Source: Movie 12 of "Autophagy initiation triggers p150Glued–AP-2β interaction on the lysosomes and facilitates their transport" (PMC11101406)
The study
The authors work with neurons and cultured non-neuronal cells and ask what controls the association of the dynactin subunit p150Glued with the endocytic adaptor subunit AP-2β. One part asks whether microtubule dynamics matter for it.

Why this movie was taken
It appears to be the vehicle control for live imaging of Rat2 fibroblasts (rat, non-cancer line) with or without 100 nM nocodazole, added 1 h before imaging to inhibit microtubule dynamics. The frames are labelled EB3-GFP and DMSO (the solvent). The file order points to the nocodazole set, but a very similar DMSO control exists for a rapamycin experiment, so the exact pairing is unsure. Green is EB3-GFP, used to mark the dynamic plus ends of microtubules. Single panel, one channel. No clock is printed and the frame interval is not stated in the main text; a scale bar is drawn without a value.

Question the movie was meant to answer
How does EB3-GFP distribute and behave over time in cells given only the solvent, as a baseline for drug-treated cells?

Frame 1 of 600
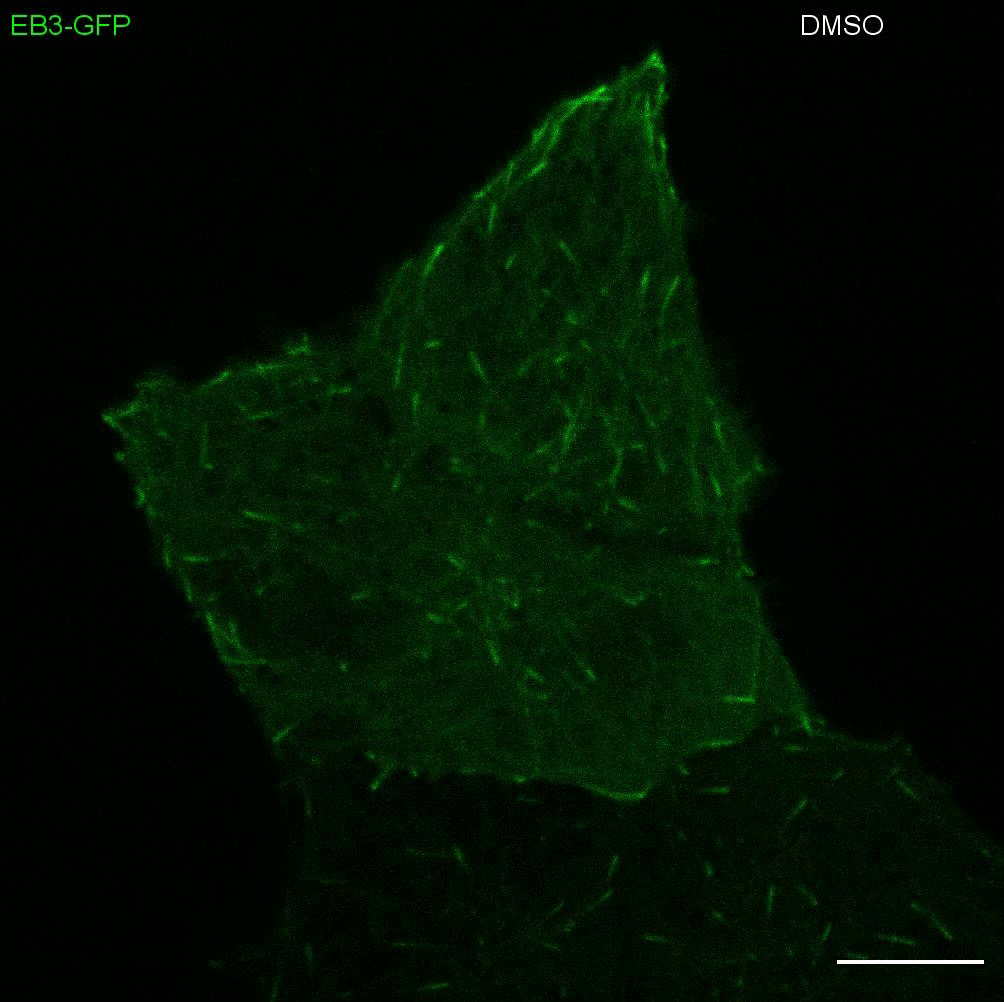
These Rat2 fibroblasts keep a microtubule network whose plus ends grow, pause and shrink, and EB3-GFP reports the growing ones. From other work, EB proteins recognise the nucleotide state of newly added tubulin (GTP or GDP-Pi) and let go as the lattice matures to GDP, so each growing end carries a comet that fades rearward, its length set by growth speed and maturation time. EBs also recruit other tip proteins, including p150Glued through its CAP-Gly domain, which is why microtubule dynamics could matter for its association with AP-2β. Nocodazole should strip comets away by stopping tubulin addition; this solvent-only cell sets the baseline.

In this frame the network looks to be actively polymerising: short, separate EB3 dashes fill the spread cell and its dimmer neighbour. Many central dashes point in mixed directions, while those in the tapering protrusion lie along its sides and crowd toward its tip, probably where microtubules are guided along the cortex. The brighter cell also has diffuse cytosolic EB3-GFP and faint long filaments, suggesting higher expression with some binding along the lattice; the neighbour, with less, shows cleaner comets. One still cannot give growth direction or speed, so active growth is inferred from comet shape.

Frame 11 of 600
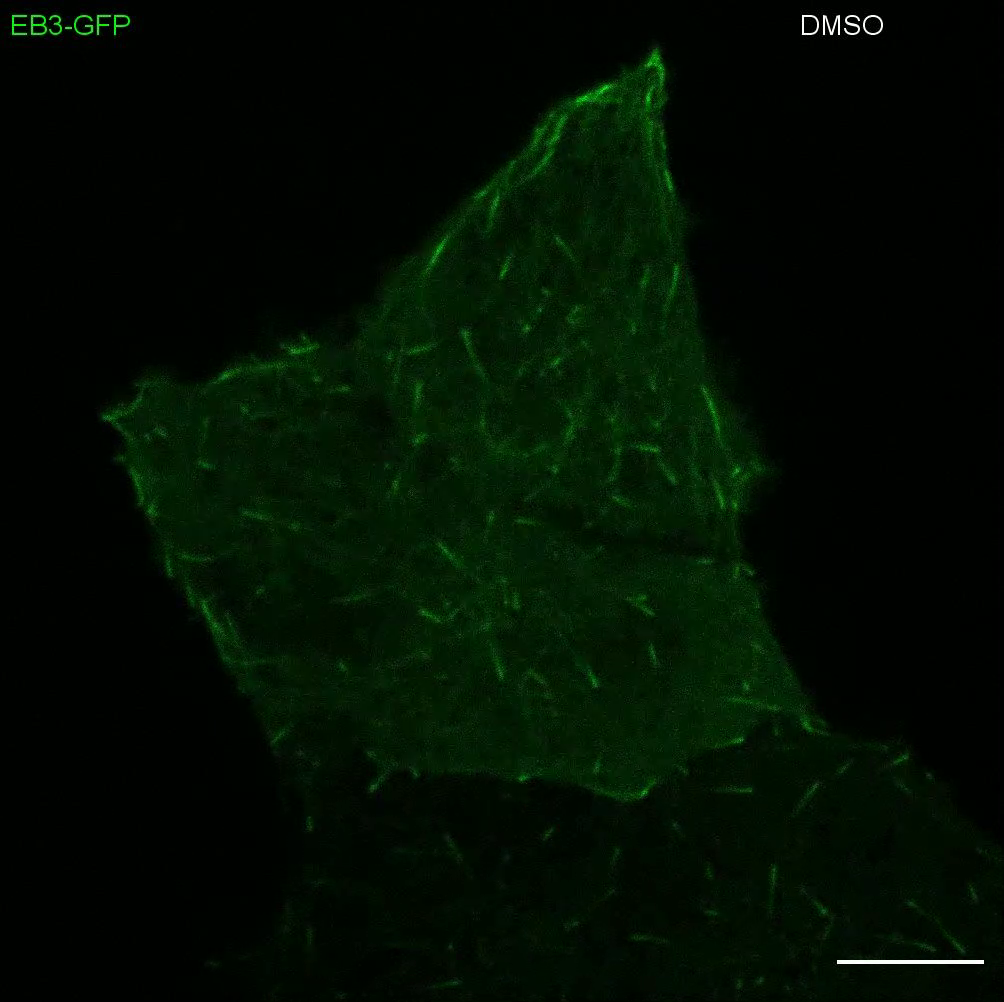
Microtubules in both cells are growing at their plus ends, so the active polymerisation inferred earlier now has direct support: individual EB3 comets advance in small, steady steps, mostly by about a comet length or less. Near the middle of the brighter cell they diverge from a common region, some heading toward the protrusion side and others toward the cell's opposite margin. This suggests a microtubule-organising centre, probably the centrosome, though no marker confirms it. Other comets follow different paths, including along the lateral edge, so the array is not purely radial.

New comets appear in the cell interior while others fade, as expected if ends are rescued or nucleated and others pause or undergo catastrophe; some may simply cross the focal plane. The faint curved filaments stay in place as comets move, supporting weak EB3 binding along existing lattice. The cell outlines barely change, so comet motion reflects tubulin addition rather than the cell moving.

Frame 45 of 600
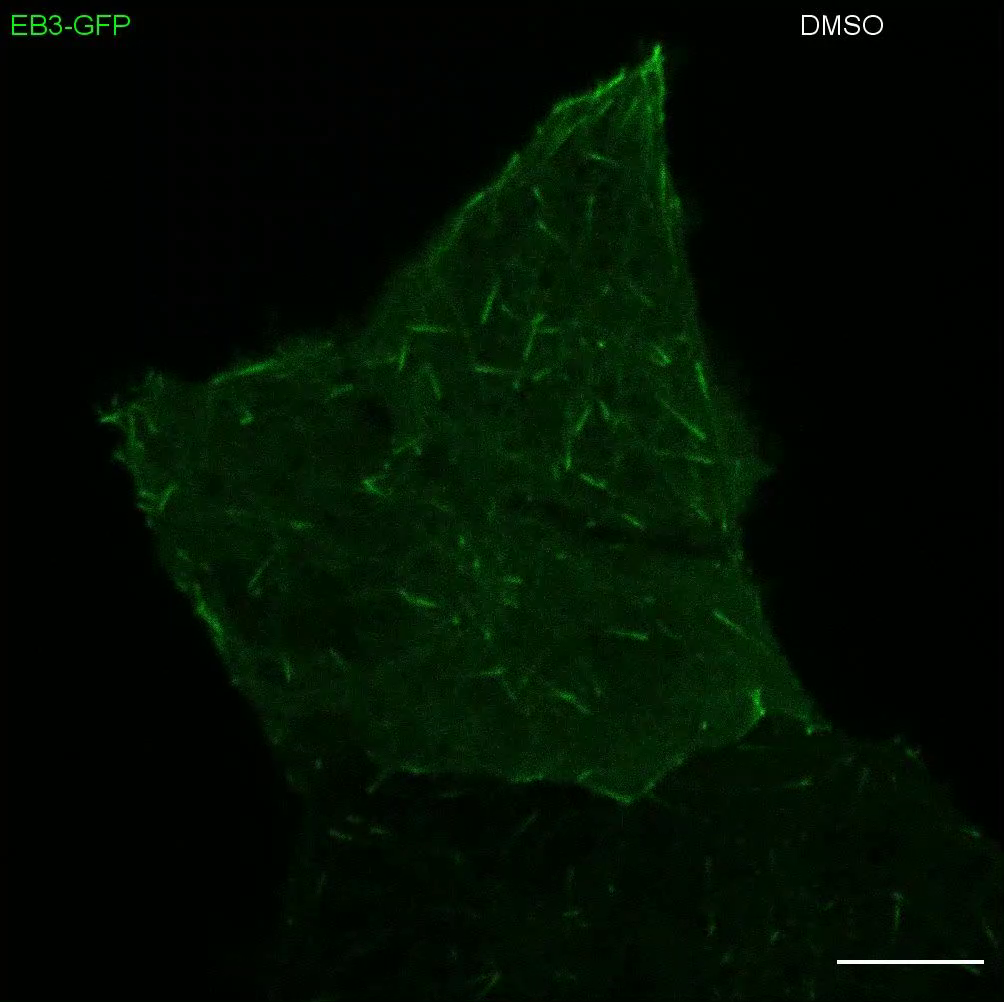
The network keeps turning over without changing its overall output, with plus ends growing along long-lived but different paths. In the protrusion of the brighter cell, one comet runs steadily back toward the cell body for two or three comet lengths, while another along the side edge advances toward the tip. Growth is therefore bidirectional here, perhaps because microtubules bend back at the cortex or arise from non-centrosomal sites. Other ends head into the side margin. A nearby dash barely moves and fades, consistent with a pause followed by EB3 loss, although it could have left focus.

At the border with the neighbour, EB3 builds up and persists at the brighter cell's corner, probably where plus ends reach the cortex and keep growing along it or stall briefly.

The faint curved filaments, described earlier as staying in place, have largely disappeared, so that labelling was not lasting. The neighbour's comets also dim, so a slight focus change may contribute to both.

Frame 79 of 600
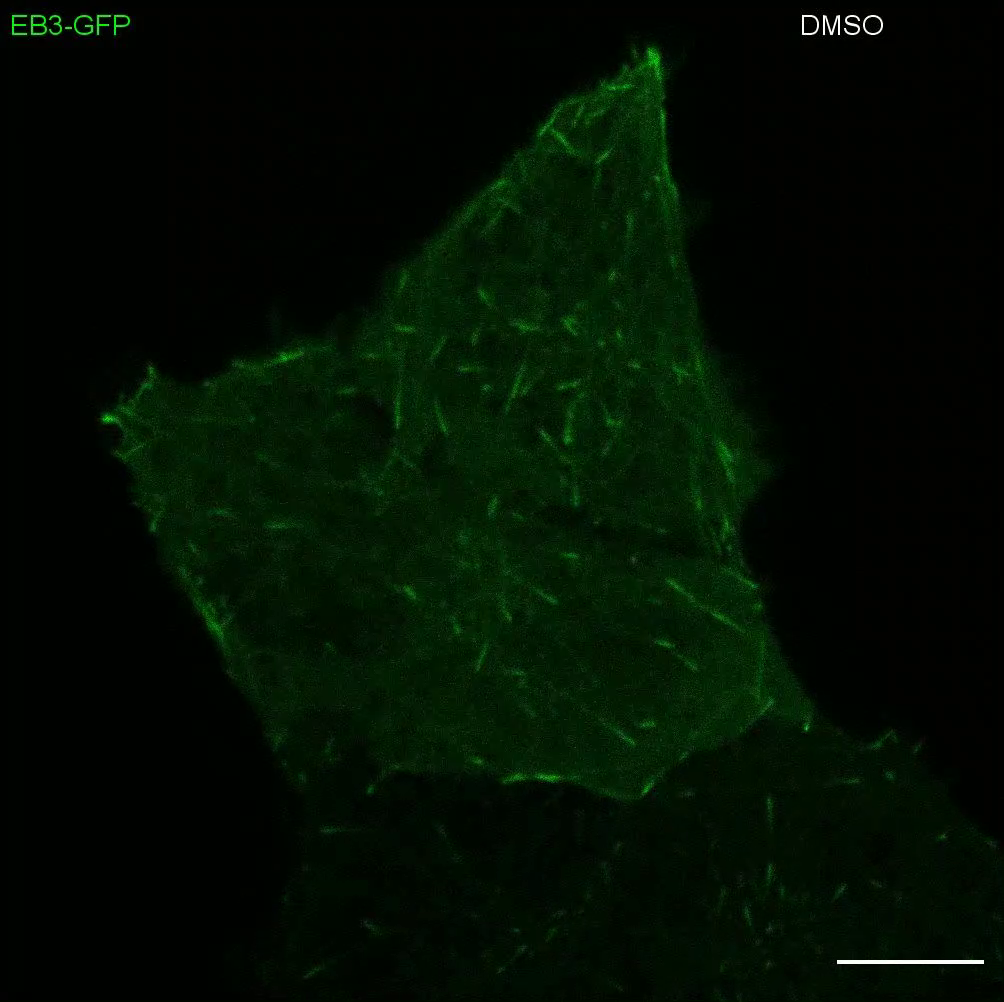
The plus ends keep growing at a similar density, and their origin and fate are now clearer. Short comets briefly form a star-shaped cluster near the middle of the brighter cell, then spread apart. This strengthens the case for an organising centre there, although Golgi-based nucleation could contribute.

Between this centre and the protrusion, several comets creep inward, away from the tip, by roughly a comet length or more. Inward growth therefore extends beyond the single example noted before, and suggests looped or non-centrosomal microtubules.

At the long free side of the cell, ends that approached obliquely give way to streaks parallel to the edge, probably because the cortex deflects growing ends and they slide along it or along existing bundles. Nearer the neighbour, two comets follow one another in line, perhaps two microtubules sharing a path.

EB3 at the shared corner has thinned, so that build-up was temporary. The neighbour's comets are distinct again, so their earlier dimming was not lasting loss of growth.

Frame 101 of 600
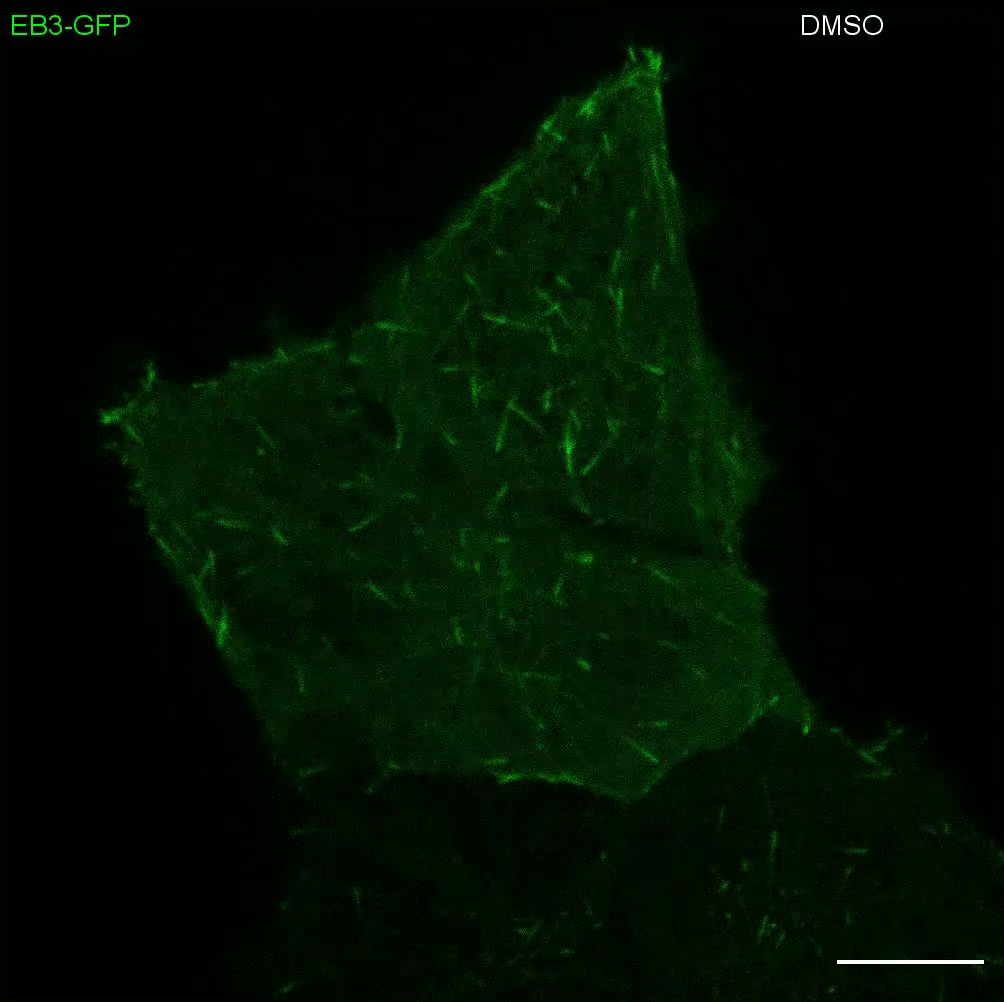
The brighter cell goes on adding tubulin at many ends in the same period, but individual microtubules now show quite different growth histories. In the region leading to the protrusion, one comet creeps steadily inward, away from the tip, while an obliquely oriented neighbour moves outward along its own axis, more evidence of mixed polarity here.

Beside them, a third microtubule grows inward: its front advances steadily by about a comet length while its rear hardly moves, so the streak brightens and lengthens. The front keeps an ordinary comet's pace. The long tail is probably lattice that matures slowly, or further ends following on the same track. Beside a dark, rounded, EB3-poor area, another microtubule slows: its long streak shortens from the rear while its front advances little, then dims. That fits slowed growth, with the older lattice maturing and releasing EB3, although loss of focus could add to the dimming.

On the long free side, several streaks converge on one stretch of edge and EB3 there stays as strong as before. Comets also persist along the opposite margin and the border with the neighbour, so ends are still being delivered to the cortex without a clear drop in growth.

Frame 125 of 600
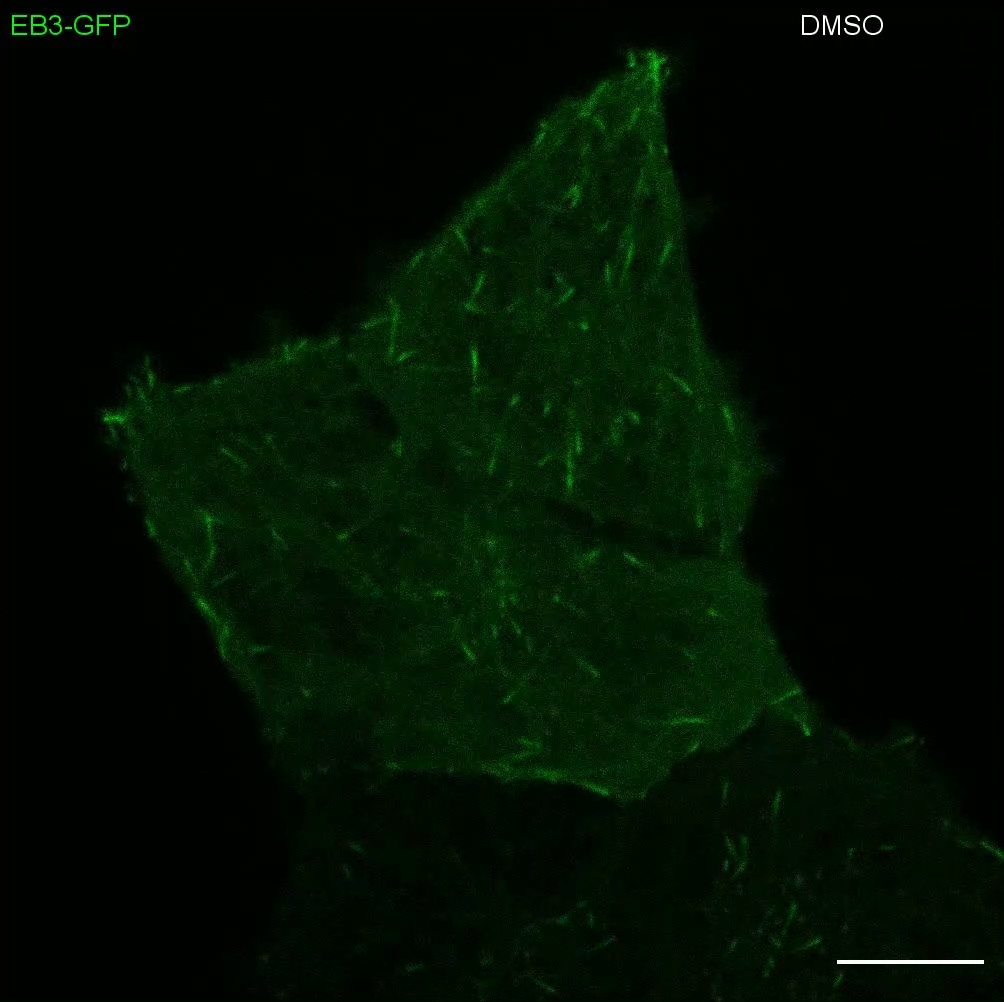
Microtubules in the brighter cell keep elongating, but the ends in one region advance at clearly different rates. One comet travels steadily toward the free side margin, its axis turning obliquely as it goes, probably because its microtubule follows a curved path. Another runs outward toward the protrusion tip. The comet heading for the notch at the protrusion's base creeps to the edge, where a differently oriented streak lengthens across its path. These arrivals again suggest that ends are continually delivered to the cortex.

The inward-growing central streak advances by less than its own length, then nearly stalls. It thins while a parallel dash appears beside its rear, modestly supporting several ends on a shared track. A second long streak also advances briefly, then almost stops yet stays bright. EB3 retention suggests that its cap has not been lost, so slow growth is likelier than catastrophe.

Short comets again populate the putative organising centre, consistent with continued nucleation balancing the ends that fade. Comets also persist in the neighbour, with no obvious overall decline in growth.

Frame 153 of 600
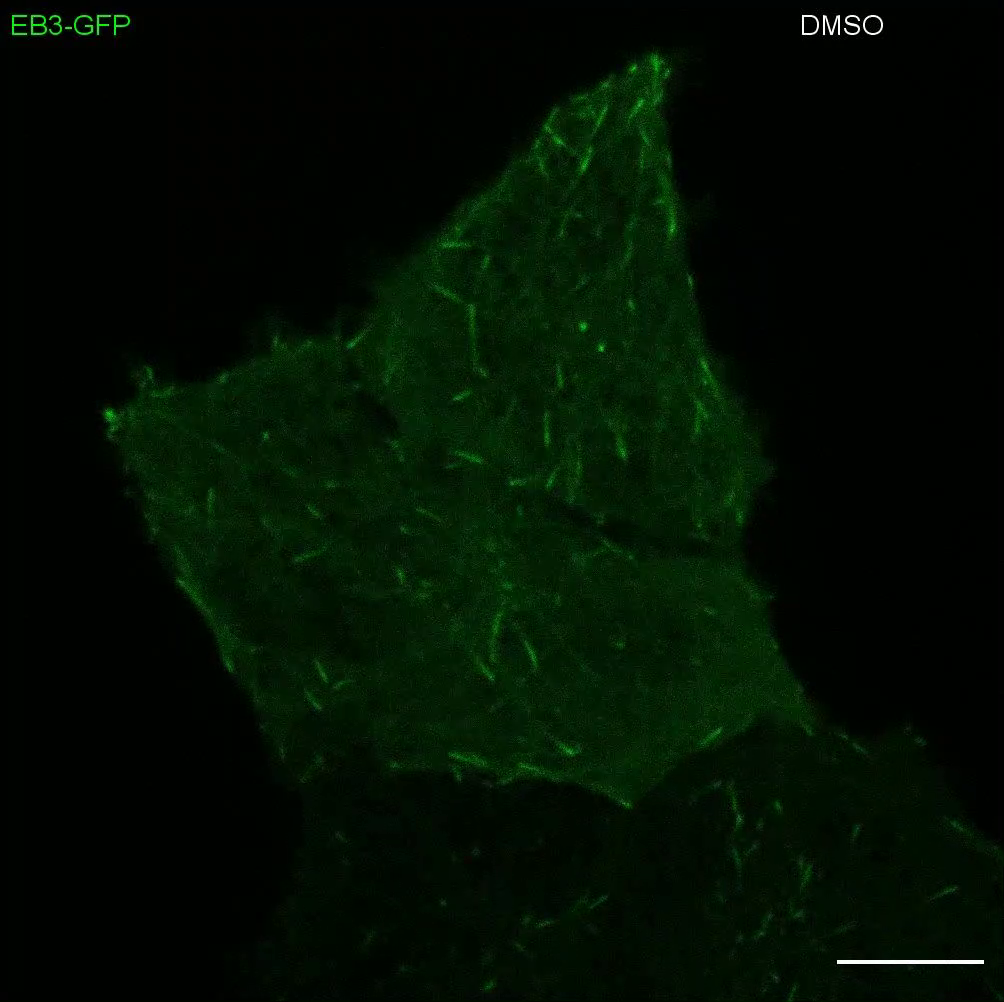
Plus ends that entered this interval looking alike meet different fates, although the cell's overall level of growth holds. At the base of the protrusion, a long streak pushes its front steadily outward by about two-thirds of its starting length while its rear holds back, so it lengthens and stays bright. The comet ahead of it turns toward the free margin, so that the two nearly meet at a bend, perhaps because they follow the same curved bundle. Nearer that margin, a long-lived bent streak dims in place and vanishes, which fits growth stopping and its EB3 sites maturing away. The persistent central streak also weakens.

Along the margin running from the protrusion tip to the neighbour, an oblique comet reaches the edge, swings parallel to it and slows, supporting cortical deflection. Fresh, longer comets extend from the putative organising centre toward the neighbour.

Two round spots stay put and brighten instead of travelling; they are possibly ends growing through the focal plane or EB3-GFP aggregates, so they should not be counted as comets.

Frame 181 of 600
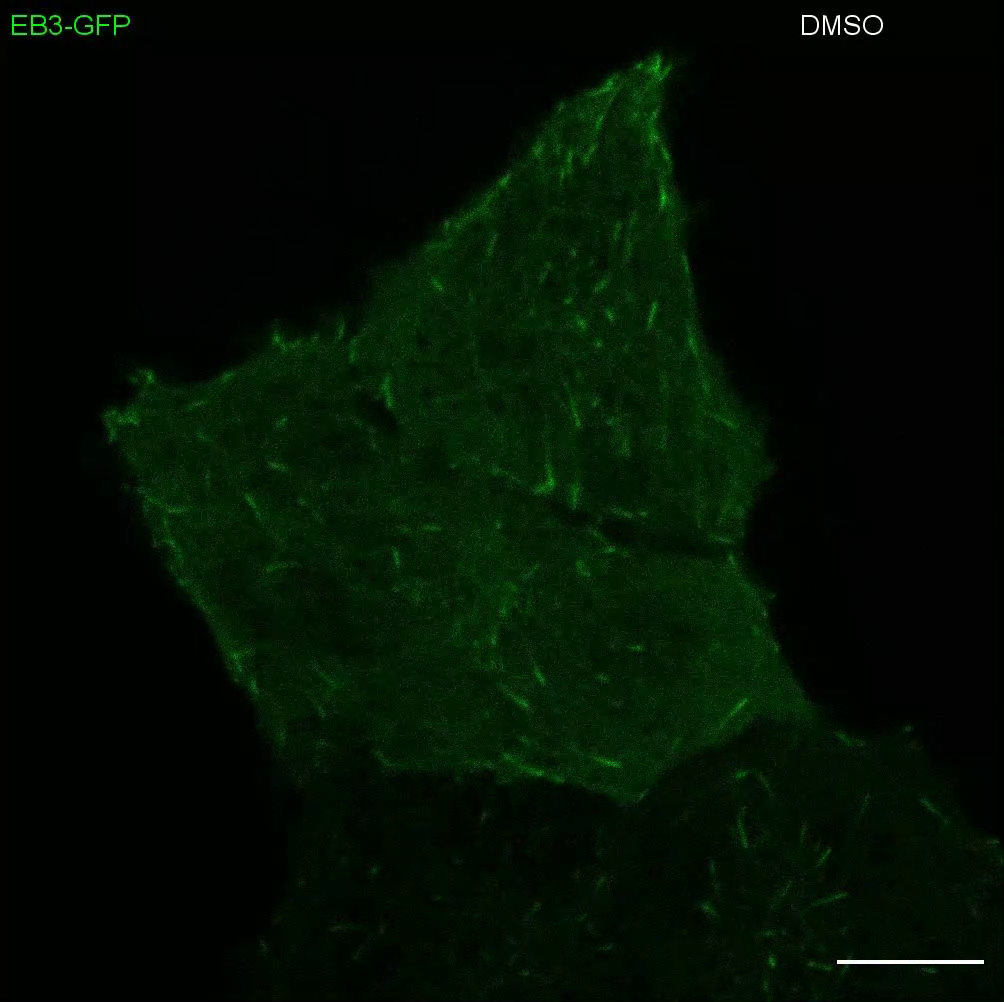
Plus-end growth continues at a similar level, but several ends now converge on one internal site. In the brighter cell, a microtubule growing inward from the protrusion lengthens its EB3 streak until it meets a narrow EB3-poor band crossing the cell. There its front slows and hooks sideways while a faint streak approaches from the side, so the bright corner could be one deflected end or two crossing. The band probably excludes microtubules, perhaps a membrane fold or dense actin bundle, though no marker identifies it.

At the base of the protrusion, the long outward streak noted before shortens mainly from its rear, its front advancing little, then fades near the bend. This fits stalled growth as older lattice loses EB3.

The two stationary round spots dim while short dashes appear around them, which makes permanent aggregates less likely. In the neighbour, comets now lie in a roughly radial arrangement, suggesting an organising centre there too.

